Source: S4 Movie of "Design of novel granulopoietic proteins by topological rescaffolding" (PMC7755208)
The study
The authors computationally designed small proteins carrying the receptor-binding site of the cytokine G-CSF on simpler scaffolds, and tested how cultured blood-forming cells respond to them compared with recombinant human G-CSF (rhG-CSF).

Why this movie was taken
It is the rhG-CSF reference in a set of four; the others show PBS only and two designed proteins (Moevan, diSohair2). NFS-60 cells, a mouse haematopoietic line routinely used to test G-CSF activity, were filmed in a live-cell imaging incubator (IncuCyte S3, 37°C, 5% CO2). Single greyscale panel; no fluorescent marker is described. The caption gives 10 days of culture; the clock (days, hours, minutes) starts at 0d 0h 0m. The frame interval is not stated. Scale bar 400 µm; printed field 1.75 × 1.29 mm. The dose (532 pM) and surface-immobilised cells are given for the matching 10-day graph and probably apply here, but this is not stated. Some frames may be corrupted, with blocky or vertical streaks and a hard-to-read clock; these are file artefacts.

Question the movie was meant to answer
How, if at all, do the number and distribution of cells in the field change over time in rhG-CSF?

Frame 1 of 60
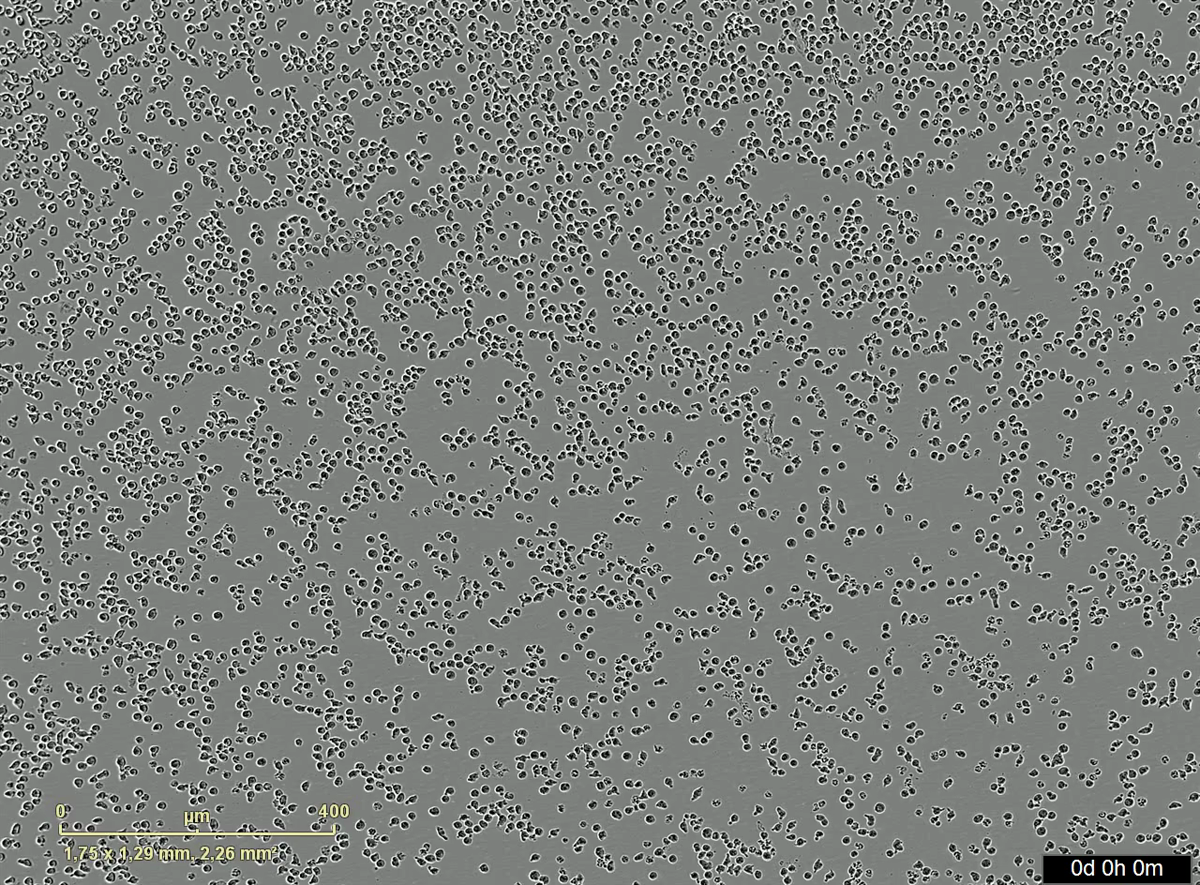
NFS-60 cells are mouse myeloid precursors that depend on a cytokine such as IL-3 or G-CSF to survive and divide. From other work, G-CSF pairs its receptors on the cell surface, activating receptor-bound JAK kinases and, through them, STAT3/STAT5, Akt and ERK signalling. This holds off apoptosis and drives the cell cycle; without cytokine, these cells normally stop dividing and die. The experiment asks how far native rhG-CSF can expand and sustain such a population over days, setting the reference for the designed proteins.

At time zero the cells form a sparse, single-layered population covering a minority of the surface. Most are round, about 10–12 µm across, with the intact, sharply refracting outline of healthy cells in this unlabelled view. Others are tapered or irregular, which could mean weak attachment or crawling, and a few shrunken, granular ones may be dying. Cells sit singly, in short chains and in loose patches, more crowded along one side of the field and separated by open ground elsewhere. That unevenness most likely reflects how they settled or were immobilised, since no growth has yet been recorded. One frame cannot show signalling or division, so it serves as the baseline.

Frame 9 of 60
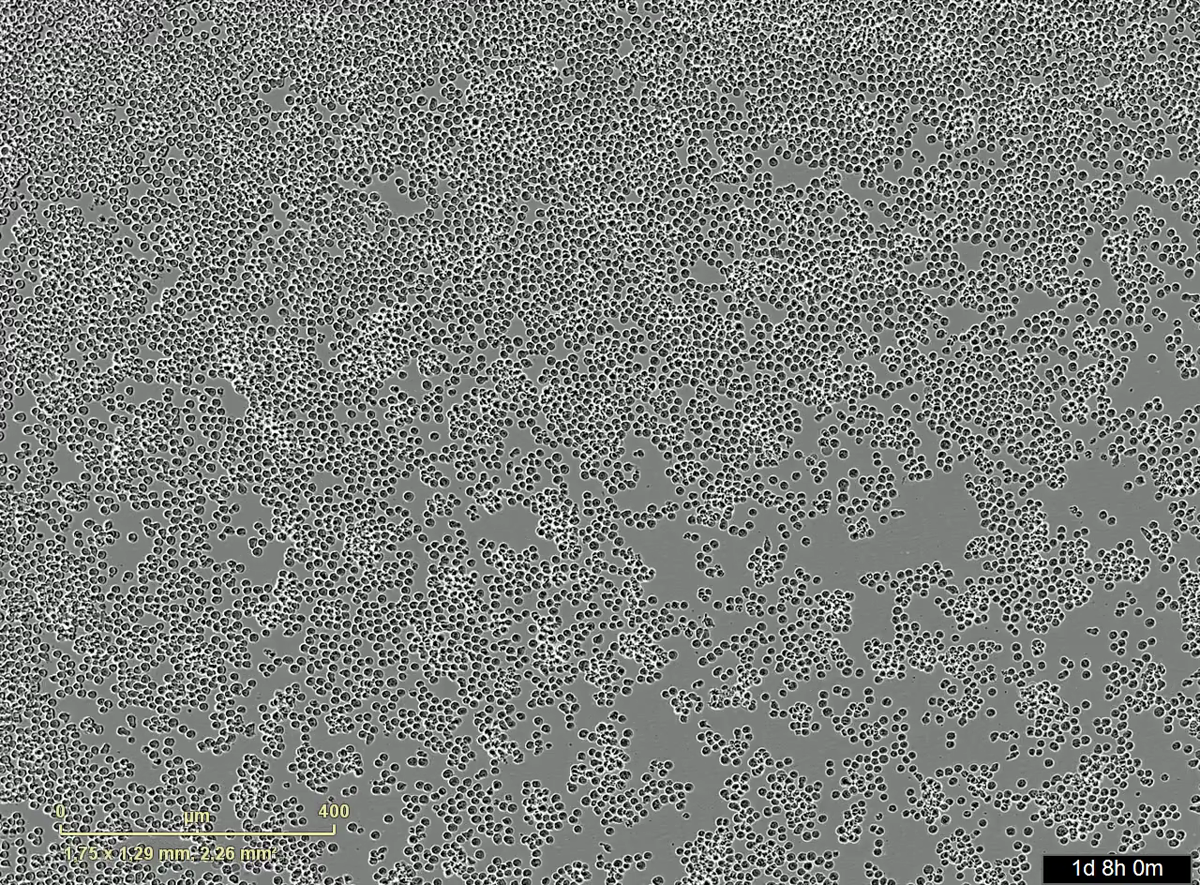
The NFS-60 population is now expanding strongly, as expected if rhG-CSF is sustaining survival and driving the cell cycle. For the first 12 h cell number stays flat and many cells remain tapered. By 16-20 h most are rounder and fuller and numbers are already rising, by about a tenth at 16 h and a third at 20 h; by 32 h they have roughly doubled, which from 16 h onward means one doubling in about 18-21 h. The lag probably reflects recovery from handling or cytokine change, plus time to grow and copy DNA before dividing. Because the tapered shapes largely give way to round ones, they look more like a temporary state than early death.

The cells also rearrange before they multiply: compact clusters and wider clearings appear by 8-12 h with no gain in number, so cells probably crawl or drift together first. Later thickening of those groups fits local division, though 4 h steps cannot resolve individual mitoses. The initially crowded side is nearly confluent, and bright patches suggest cells overlapping. The sparse region still has open ground, so the broad seeding gradient persists even though the fine arrangement has changed.

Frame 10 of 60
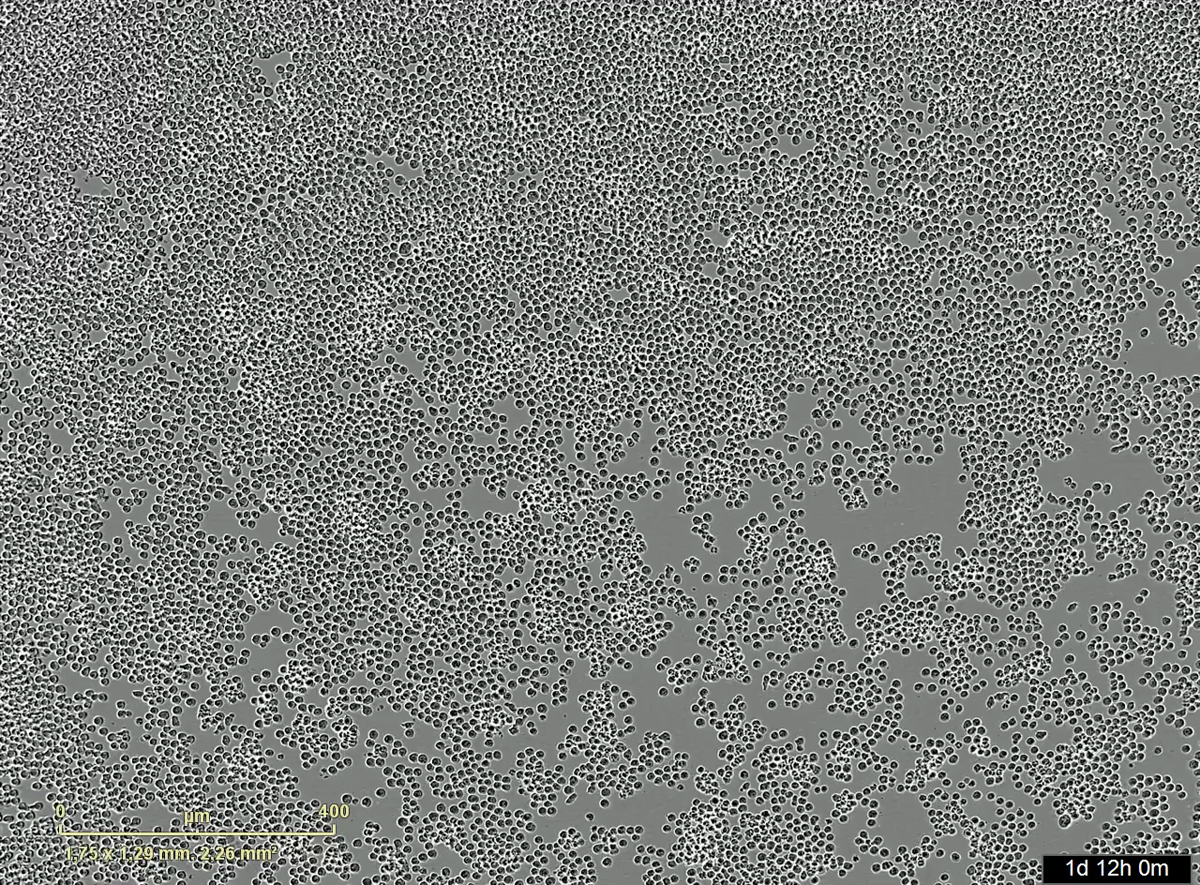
The NFS-60 population is still in its fast growth phase, with cells filling the remaining space around existing groups. Over these 4 h cover rises visibly but modestly. In the intermediate-density zone beside the crowded side, gaps narrow or close and loose patches merge into a nearly continuous sheet of round, sharply outlined cells. The sparse region also thickens, yet its larger clearings persist and its patches keep much the same arrangement. That supports local division, with daughters probably nudging neighbours outward, over wholesale migration or a fresh wave of settling cells, though short-range movement surely contributes.

Cells show no widespread shrinkage or fragmentation, so survival appears to be holding, as sustained G-CSF receptor signalling would predict. The already packed zone gains little visible cover because bare surface is nearly gone. Further division there could stack cells, so cover will increasingly underestimate cell number.

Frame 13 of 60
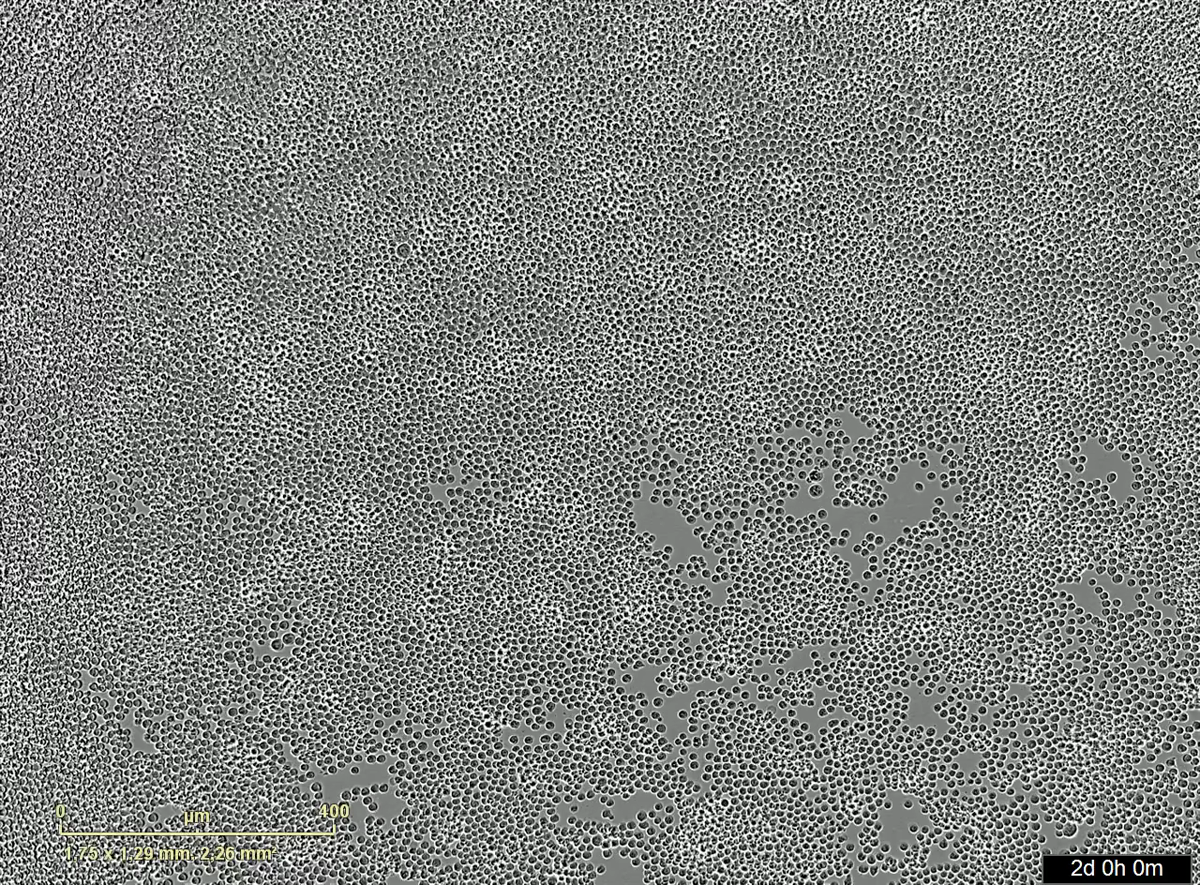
The NFS-60 population has grown to near-confluence by 2 days, so rhG-CSF is still supporting net expansion with no sign of a plateau in survival. Cells close most of the remaining ground in the formerly sparse region, with the largest gain in cover between 36 and 44 h and a smaller one by 48 h. That slowdown probably reflects lack of bare surface rather than slower division.

Clearings shrink inward from their edges, while the largest stay in place with only a few single cells inside. This fits daughters displacing neighbours locally, since free drift or fresh settling should have scattered cells more evenly into the gaps.

In the packed sheet, cells look smaller and more closely set than those beside clearings, and bright patches spread. Crowding and the start of stacking are likely, although overlap also blurs outlines. Widespread fragmentation is still absent, suggesting that neither cytokine nor nutrients have yet become limiting.

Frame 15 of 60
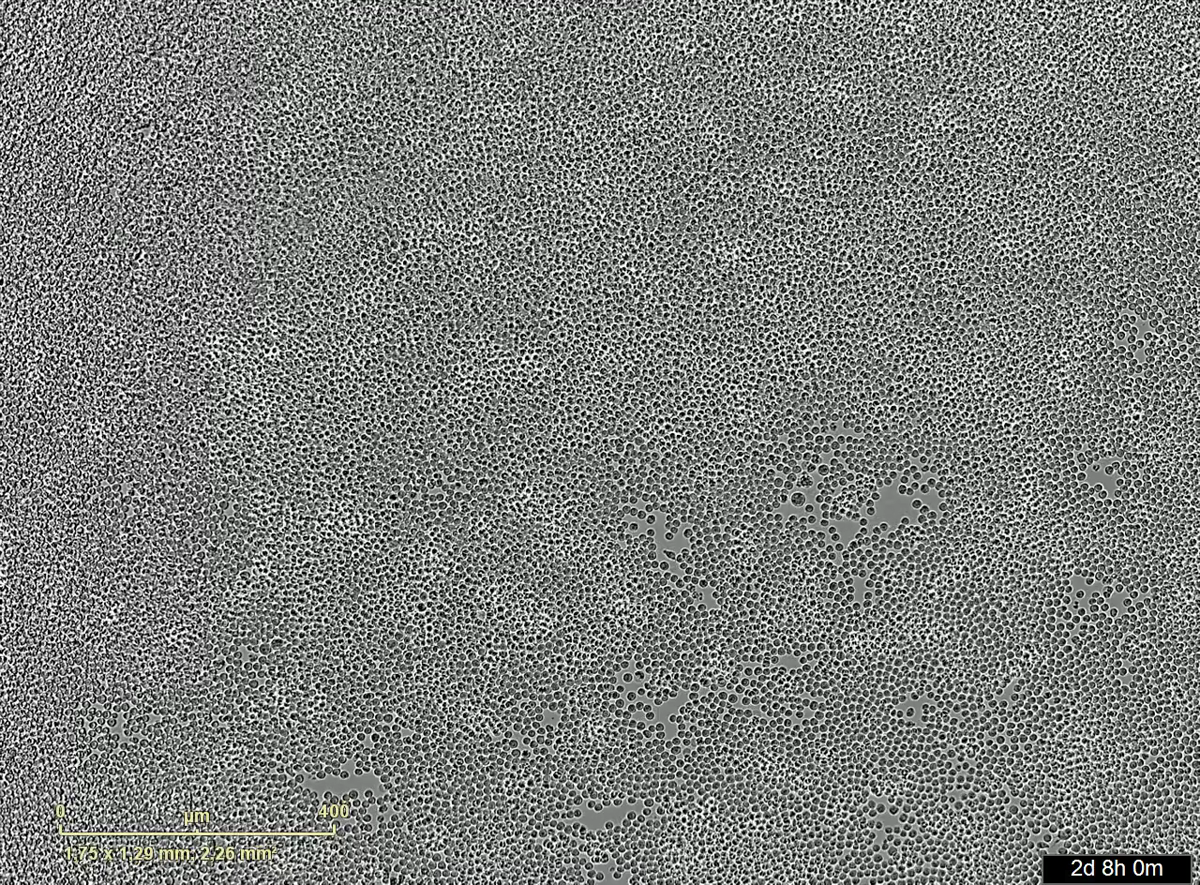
The NFS-60 population is still growing under rhG-CSF, mainly by filling and tightening the less crowded regions. Cells there shrink bare ground from about 1.7% to 0.4% of the field over 8 h, closing the small gaps and narrowing the larger clearings from their edges, while the biggest remain in place. Away from the crowded side, centre-to-centre spacing falls from roughly 12 to 11.5 µm, as expected when new daughters are pressed into a sheet with little free surface.

On the crowded side, cells are already only about 11 µm apart and come no closer in this time. Further daughters there could be rising over their neighbours, or division could be slowing; the view cannot separate these. The zone of coarse texture seems to widen inward, but it ends at a straight edge where the image also loses its faint tint, so compression probably exaggerates it and it is no measure of stacking.

Cells bordering the clearings stay round and sharply outlined, without widespread fragmentation, so cytokine-supported survival still seems to hold.

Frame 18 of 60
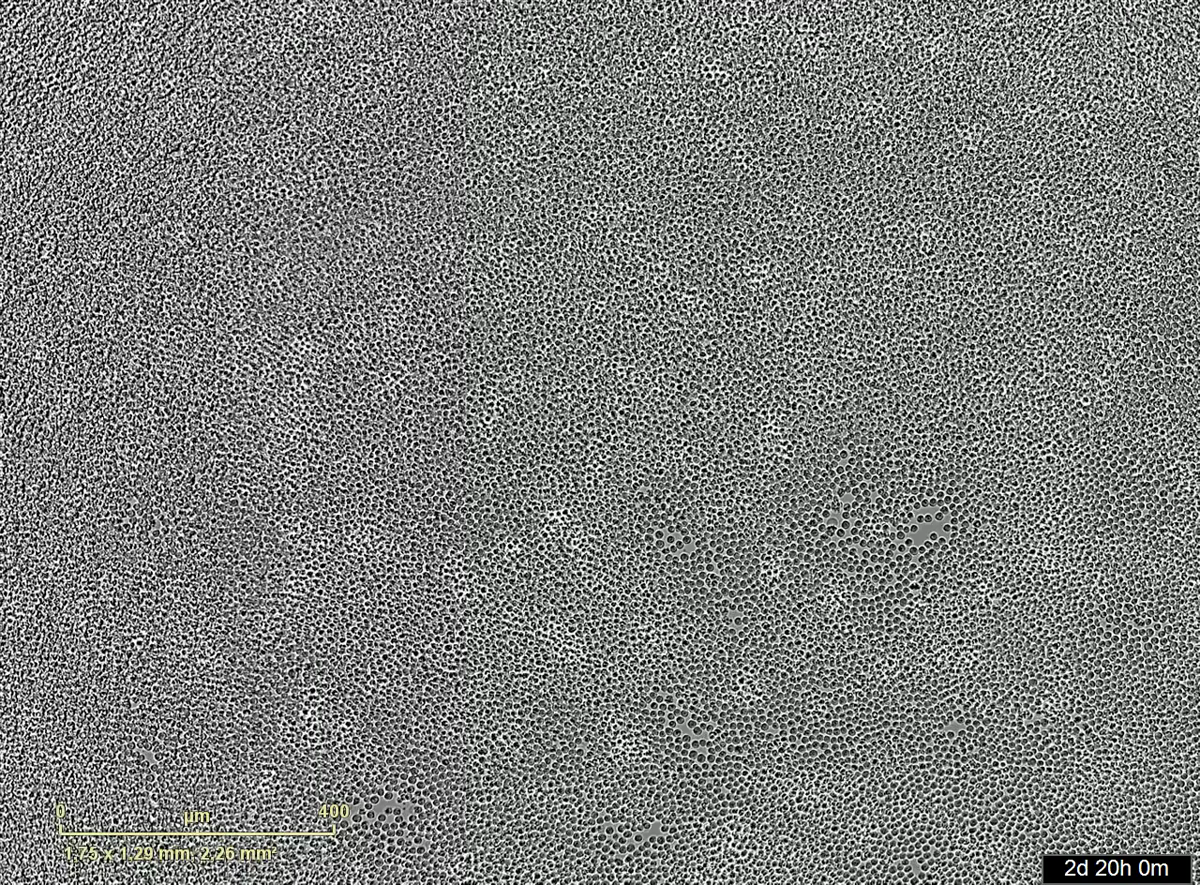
The NFS-60 cells have almost completed their first layer, and rhG-CSF still supports net expansion. Cells fill most small gaps by 2 d 16 h, and by 2 d 20 h only remnants of the largest clearings survive, each ringed by round, intact cells. Around them, cells take on a tight, nearly hexagonal packing, as expected when soft spheres are pressed together by new daughters. Most of the sheet now shares the crowded side's spacing of about 11 µm, while cells in the last area to fill sit nearer 11.6 µm, so the sparser regions are catching up.

Bright clusters persist or appear within the sheet, well away from the crowded side. They probably mark local spots where displaced daughters rise into a second layer, meaning stacking need not come only from the dense zone. Coarse texture also spreads further inward, but its straight edge follows compression rather than cell density. Cells show no widespread shrinkage or fragmentation. With bare surface nearly gone, cover can no longer report growth, and continued division must be inferred from crowding.

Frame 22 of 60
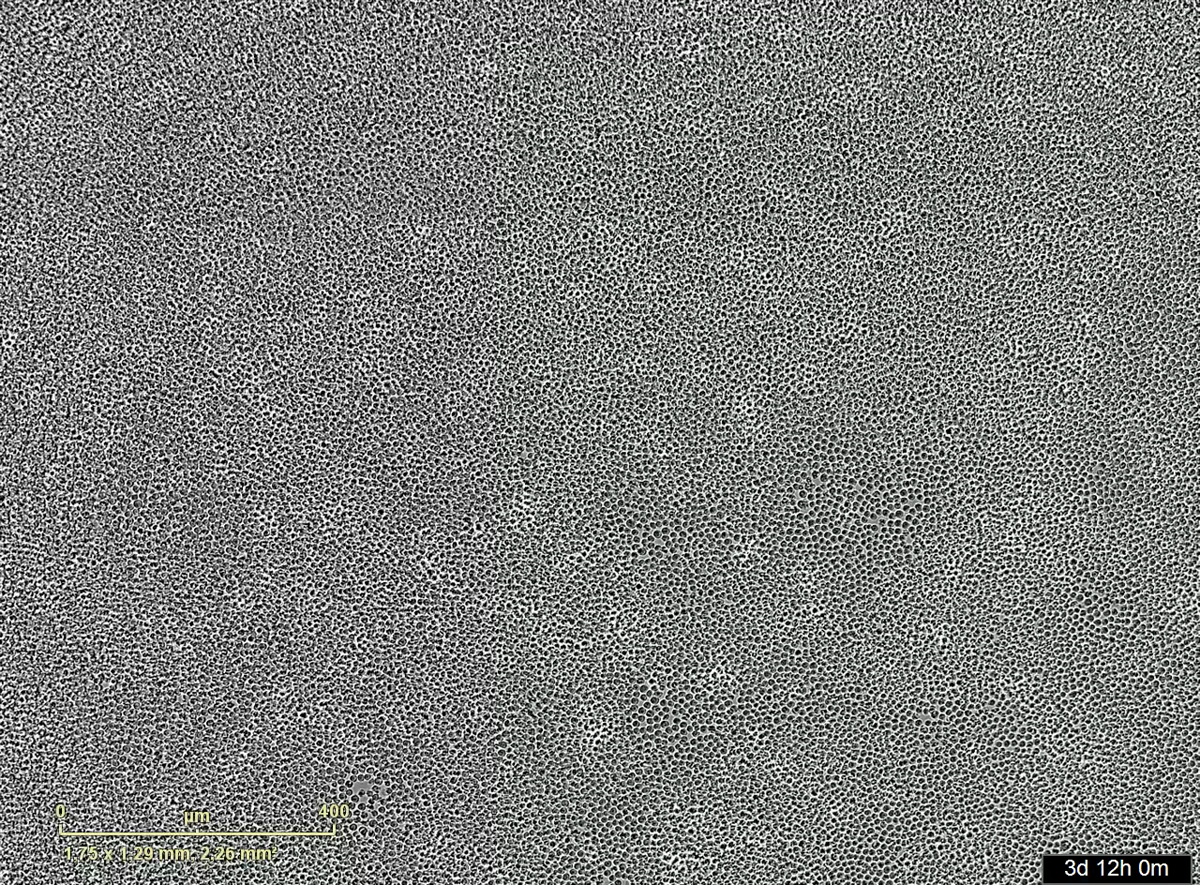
The NFS-60 cells have now closed their first layer and have packed more tightly as they did so, so rhG-CSF is still sustaining a dense, living and probably still growing population. Cells shut most of the remaining clearings by about 3 d 4 h, leaving only slivers at 3 d 12 h. Over these 16 h, centre-to-centre spacing falls by about 10% in the last area to fill, to near 10.5 µm, and by about 5% elsewhere, to near 10.3 µm. The last areas to fill still hold the clearest, most loosely packed round cells, so the original seeding gradient is fading but not gone.

New daughters squeezing into the sheet would explain the closer packing; some cell shrinkage cannot be excluded. Others could be rising above the layer, and bright clusters scattered through the sheet fit such overlap. They change shape and position between frames, however, so they cannot serve as a growth measure. On the crowded side, the coarse texture fluctuates and becomes finer rather than advancing, so it does not show a spreading second layer.

Cells show no widespread shrinkage or fragmentation, so survival appears intact, but a slowing cell cycle from crowding or nutrient depletion cannot be excluded.

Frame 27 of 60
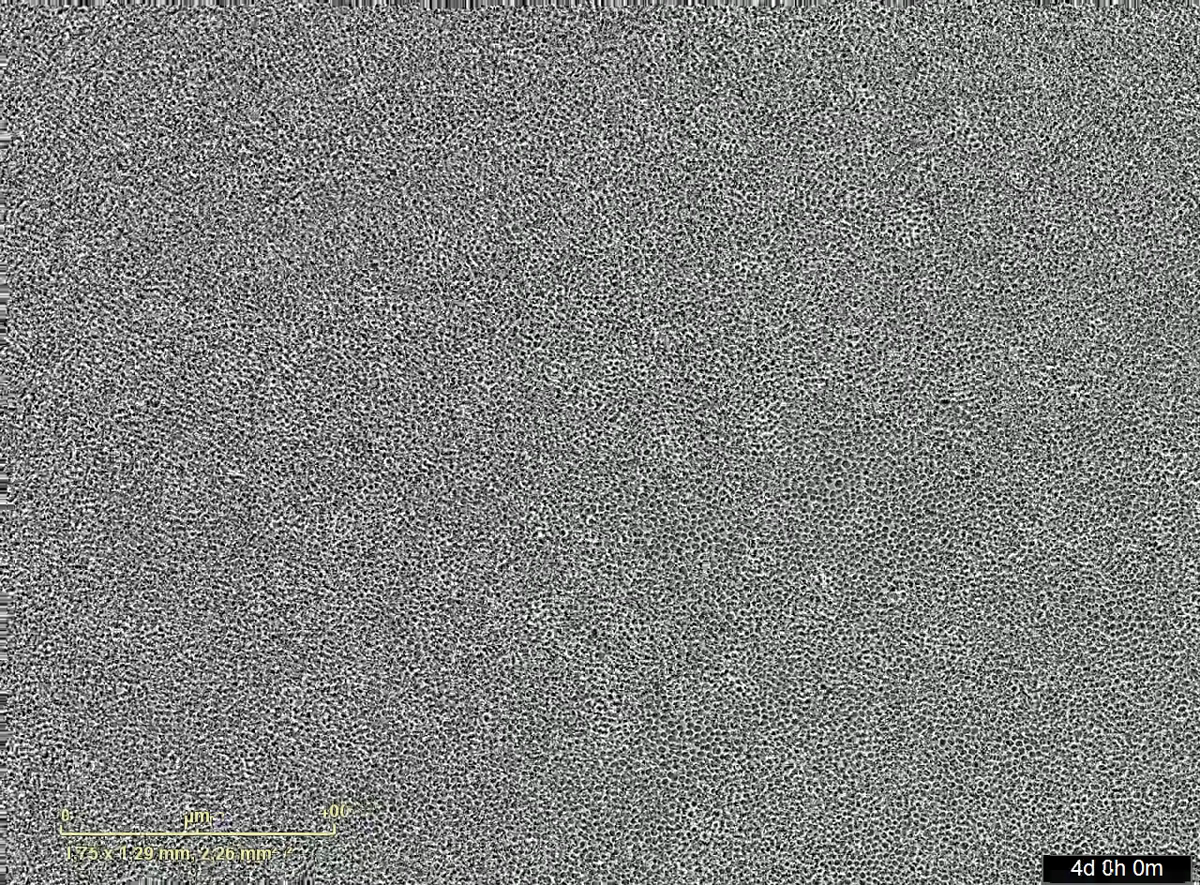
The NFS-60 cells have closed nearly the last slivers of surface, and the sheet then holds without clear further crowding. In the last area to fill, round cells are still easily told apart at 4 d, and their spacing, about 10.5 µm, is the same as at 3 d 12 h and close to that of the rest of the field. Tightening has therefore slowed sharply now that the layer is complete. Contact or crowding may be slowing the cell cycle, nutrients may be running lower, or daughters may be leaving the plane; spacing in one plane cannot distinguish these.

Over the next 8 h cell outlines break into a finer, irregular texture across the whole field, but spacing stays unchanged and much of the detail is carried over from the preceding images. That is most likely compression damage rather than shrinkage or a new cell layer. The late-filling region keeps the clearest outlines, as its larger round cells survive the damage best.

The cells show no gaps or collapse, so there is no sign of mass death, but individual viability can no longer be judged reliably.

